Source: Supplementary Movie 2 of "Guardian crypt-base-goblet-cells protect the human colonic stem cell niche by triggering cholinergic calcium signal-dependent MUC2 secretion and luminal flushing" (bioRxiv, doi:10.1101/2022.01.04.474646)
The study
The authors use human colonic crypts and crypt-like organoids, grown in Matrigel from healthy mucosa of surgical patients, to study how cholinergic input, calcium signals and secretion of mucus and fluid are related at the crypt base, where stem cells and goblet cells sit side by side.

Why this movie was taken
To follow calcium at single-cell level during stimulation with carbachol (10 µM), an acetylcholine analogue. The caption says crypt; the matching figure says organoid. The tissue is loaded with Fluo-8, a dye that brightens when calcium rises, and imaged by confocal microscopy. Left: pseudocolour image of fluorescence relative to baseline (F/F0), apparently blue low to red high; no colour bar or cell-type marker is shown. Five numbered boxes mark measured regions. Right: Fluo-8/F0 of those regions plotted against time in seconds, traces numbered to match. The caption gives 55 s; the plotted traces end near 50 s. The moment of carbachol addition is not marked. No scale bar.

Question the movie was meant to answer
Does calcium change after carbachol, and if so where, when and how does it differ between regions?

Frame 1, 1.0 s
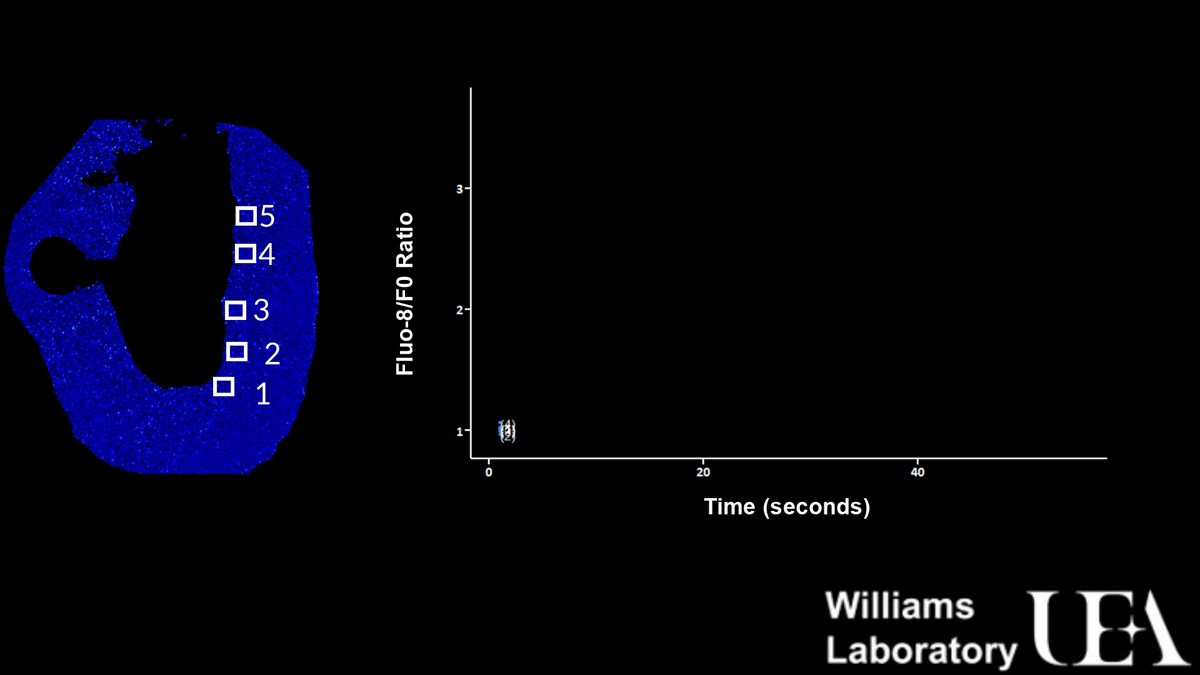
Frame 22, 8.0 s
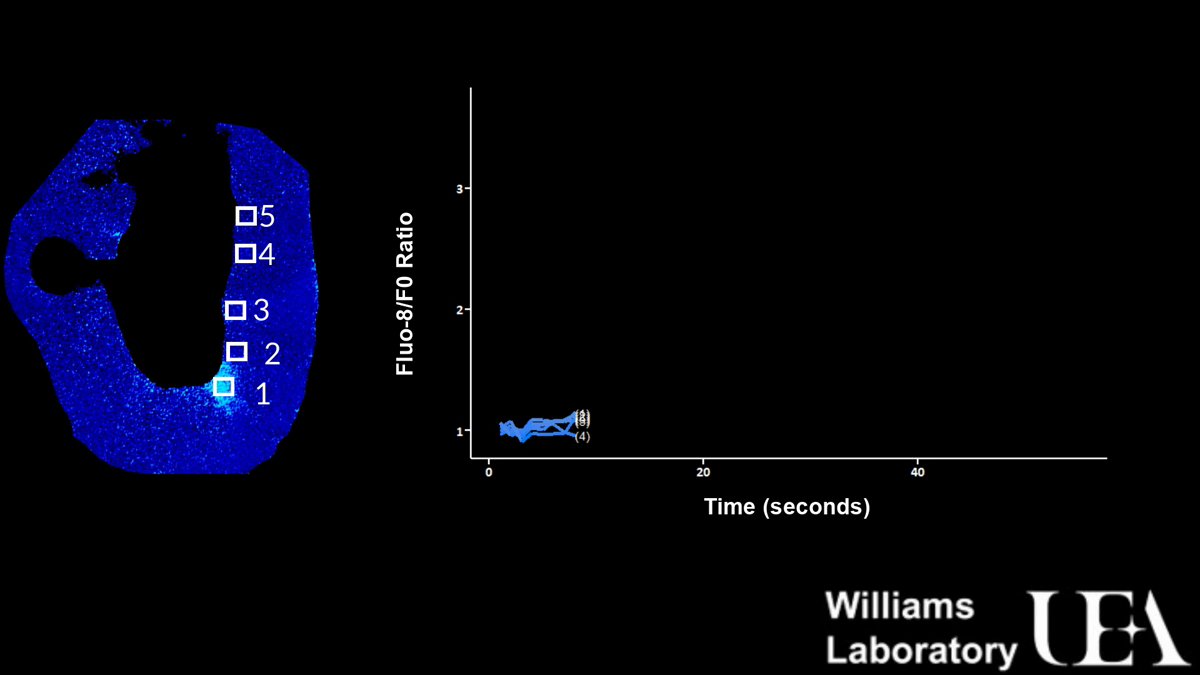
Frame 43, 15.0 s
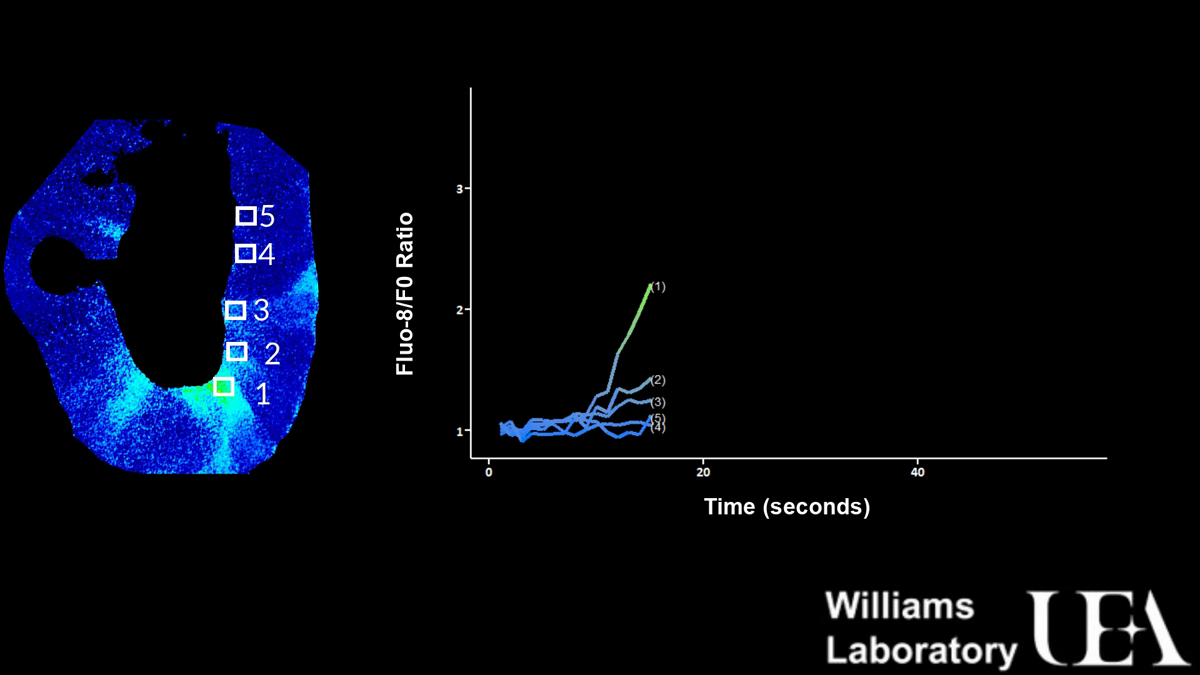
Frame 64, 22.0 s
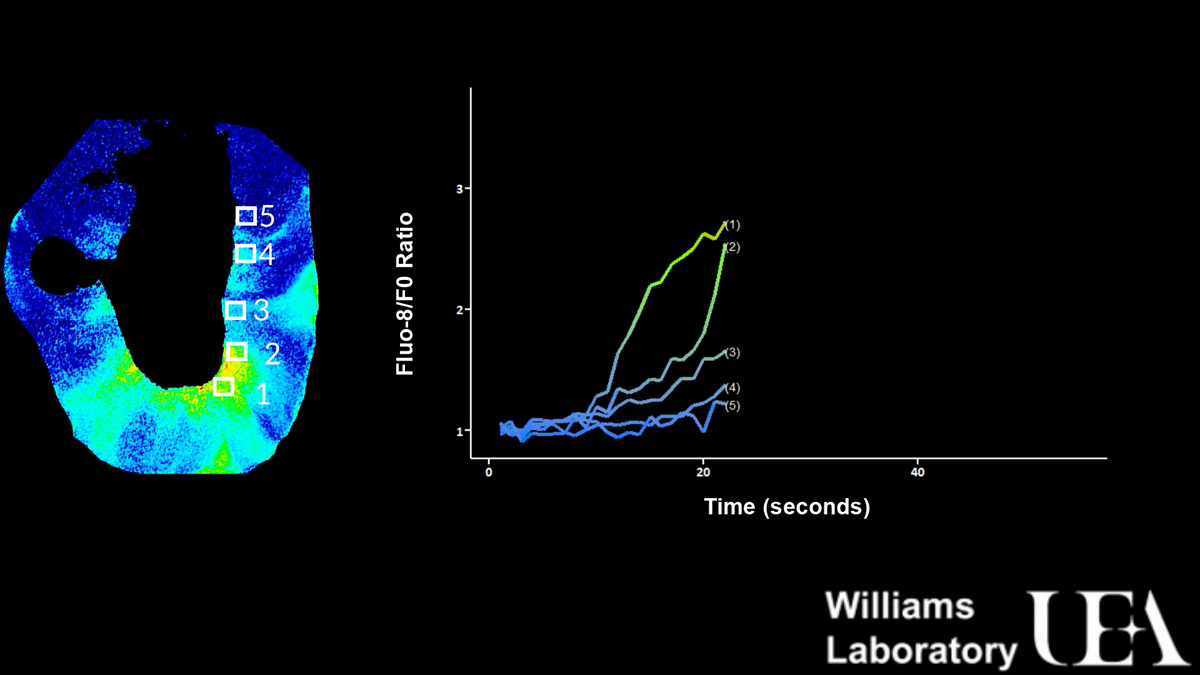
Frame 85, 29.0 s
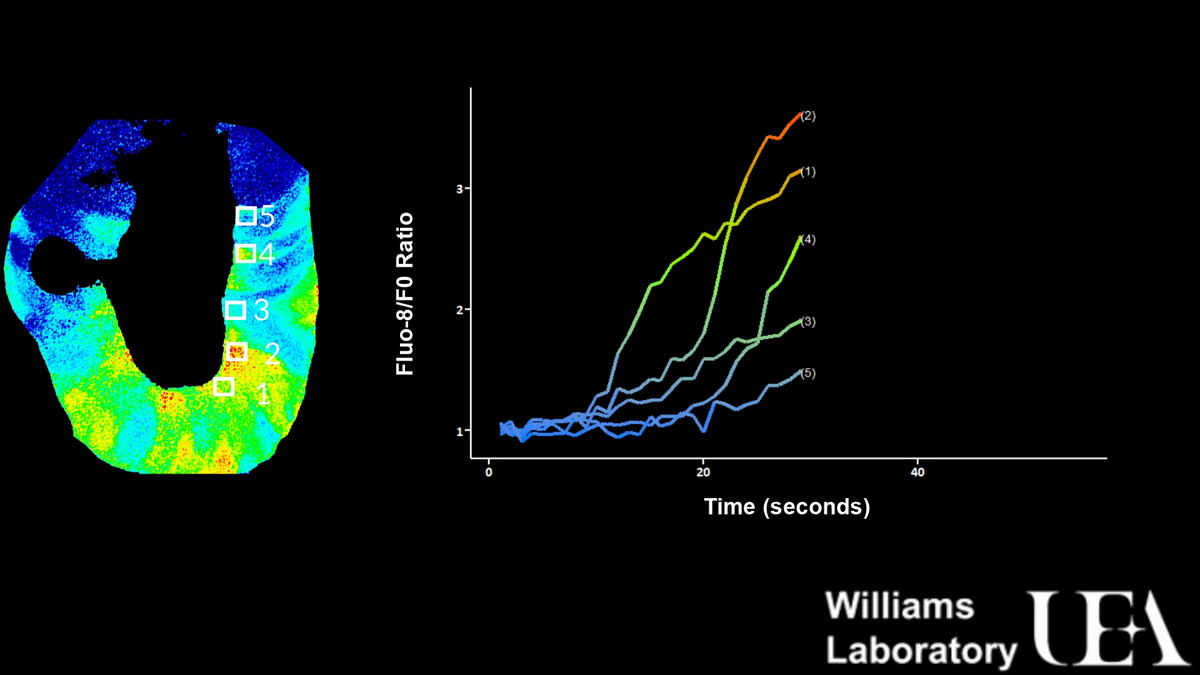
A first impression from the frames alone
Calcium starts almost together at three separated sites, so some cells may be scattered initiators rather than followers of one base origin. Frames: by 8.0 s the region 1 focus is clear, and a faint patch is already visible above the pocket mouth (perhaps from 6.3 s) with a thin rise at the outer edge level with regions 3-4. Both faint sites then grow in place (clear by 12-15 s) while the epithelium between them and the base stays near baseline. Two of the three therefore lie well above the base. Knowledge: in other epithelia stimulated through IP3, a few highly sensitive cells respond first when agonist reaches all cells. Inference: the tissue may contain dispersed initiator cells with more receptor or a more sensitive store, and the base-to-top gradient may reflect their density as well as any spread. The site above the pocket could also be a small second niche if the pocket is a bud.

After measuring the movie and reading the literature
Gut calcium response starts at several separate sites
In one human colon organoid given an acetylcholine-like drug, calcium rose first at the crypt base and then, one to five seconds later, at two places up the walls that no wave visible in the imaged plane had reached.

No test of mechanism was possible: there is no 3D stack, no blocker, no repeat stimulus and no marker at one of the two upper sites. What follows is timing in one plane of one organoid, with a second organoid as partial support.

The base of the organoid responds first, as the authors say, at 9 of 9 thresholds. It is not the only start. At 8 s, a second after the base is clear, the lip above the round pocket (1.14) and the outer edge level with regions 3-4 (1.12) are above the 1.05 that bounds 99% of late-responding tissue. Lasting rises come at 10 s at the outer edge and 12 s at the lip, while much of the tissue towards the base waits until 15-18 s. Both sites are separate starts at 9 of 9 thresholds, and the flipped control gives none at 3 of 3. At F/F0 > 1.2 the lip is an island for 20 s and the outer site for 5 s; I earlier gave 7 s for the latter at a higher threshold, lengthened by the masked boxes.

Two results narrow the first reader's idea. 'Almost together' fits only the weak first signal. And there are 7 starts besides the base by 20 s, several of them late and on the outer edge. That looks more like cells with a range of delays, shortest at the base, than like a few special initiators. It also leaves some room for uneven drug arrival.

Movie 3 gives separate starts at 8 of 8 thresholds, a left-wall one at 5 of 8, but it is noisier, its upper-left patch has a drifting baseline, and at another threshold the left wall is already joined to the area near the base. Movie 1 shows one focus, with blur.

A front hidden outside the plane remains the main rival. For the lip it would have to run about 3-14 times faster than the visible front; for the outer site the argument is weaker.

By my hand registration the outer site is the basal end of a stem-labelled cell. If so, it departs from the authors' scheme of an apical start at the base (Fig. 8d), but a tilted cell could look the same. The lip was not typed.

Figure 2g shows both sites unmarked and Figure 2h plots neither. Several starters plus a gradient are known in liver, and initiator cells in fly discs. What is left as new is this pattern in human colon, in one organoid plus a moderate second case.

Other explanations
1. Hidden front out of the plane (about 0.2). For: single plane, tube-shaped tissue; the outer site may be part of a tilted cell and joins the base region after only 4-6 s. Against: needs about 3-14 times the in-plane speed for the lip, which stays isolated about 20 s. Cannot be tested here.
2. Uneven agonist arrival through the tap (Methods) (about 0.1). For: outer site and several later starts lie on the outer edge. Against: base and lip start at the lumen; adjacent outer edge is late.
3. Paracrine relay from base to distant sensitive cells (about 0.06). For: lip faces the lumen. Against: outer site does not. Untested.
4. Noise, edge or motion artefact (about 0.04). For: lip tissue is dim and noisier (0.088 vs 0.065); outer site touches the mask edge. Against: 9 of 9 thresholds, flipped control empty, inward growth, stable mask.
5. Second niche in a bud: cannot tell; DIC shows a rounded cluster at the pocket, unlabelled in the cell map.

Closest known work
Nearest opened: PMC6180170, liver lobule: calcium waves start from multiple hepatocytes over a fairly wide area near the central vein, with graded gene expression. Same: several starters plus a tissue gradient. Differs: organ, hormone.
PMC8601605 (opened), fly wing disc: 'initiator' and 'standby' cells differing in PLC activity, joined by gap junctions. Same: scattered starters under IP3 signalling. Differs: fly, model-based.
PMC6949263 (opened): mouse gut; abstract proposes Prox1+ endocrine cells as primary cholinergic sensors; keyword passages show no calcium-onset map.
PMC10396310 (abstract only): airway brush cells start a calcium wave via acetylcholine and gap junctions.
Source preprint 10.1101/2022.01.04.474646 (opened): base origin only.
Left as new: separate upper starts in human colonic epithelium, in 1 organoid with moderate support from a second. The group's earlier crypt papers (refs 9, 22, 25) were not opened and might show it.

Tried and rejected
Patch at 6.3 s: not clearly above noise. Noise or edge artefact: not favoured after null areas and flipped control. Continuous in-plane front to the lip: rejected at 9 of 9 thresholds. Seven-second isolation of the outer site: withdrawn, 4-6 s once boxes are filled. Exactly three initiators: rejected, 7 further starts at F/F0 > 1.2. Base not first: rejected in Movie 2; in Movie 3 the base ties with an unreliable upper-left patch at low thresholds. Goblet identity of the outer site: not favoured by hand registration. Extra Movie 1 sites: low threshold only, not counted. First Movie 3 script ran out of memory, replaced.

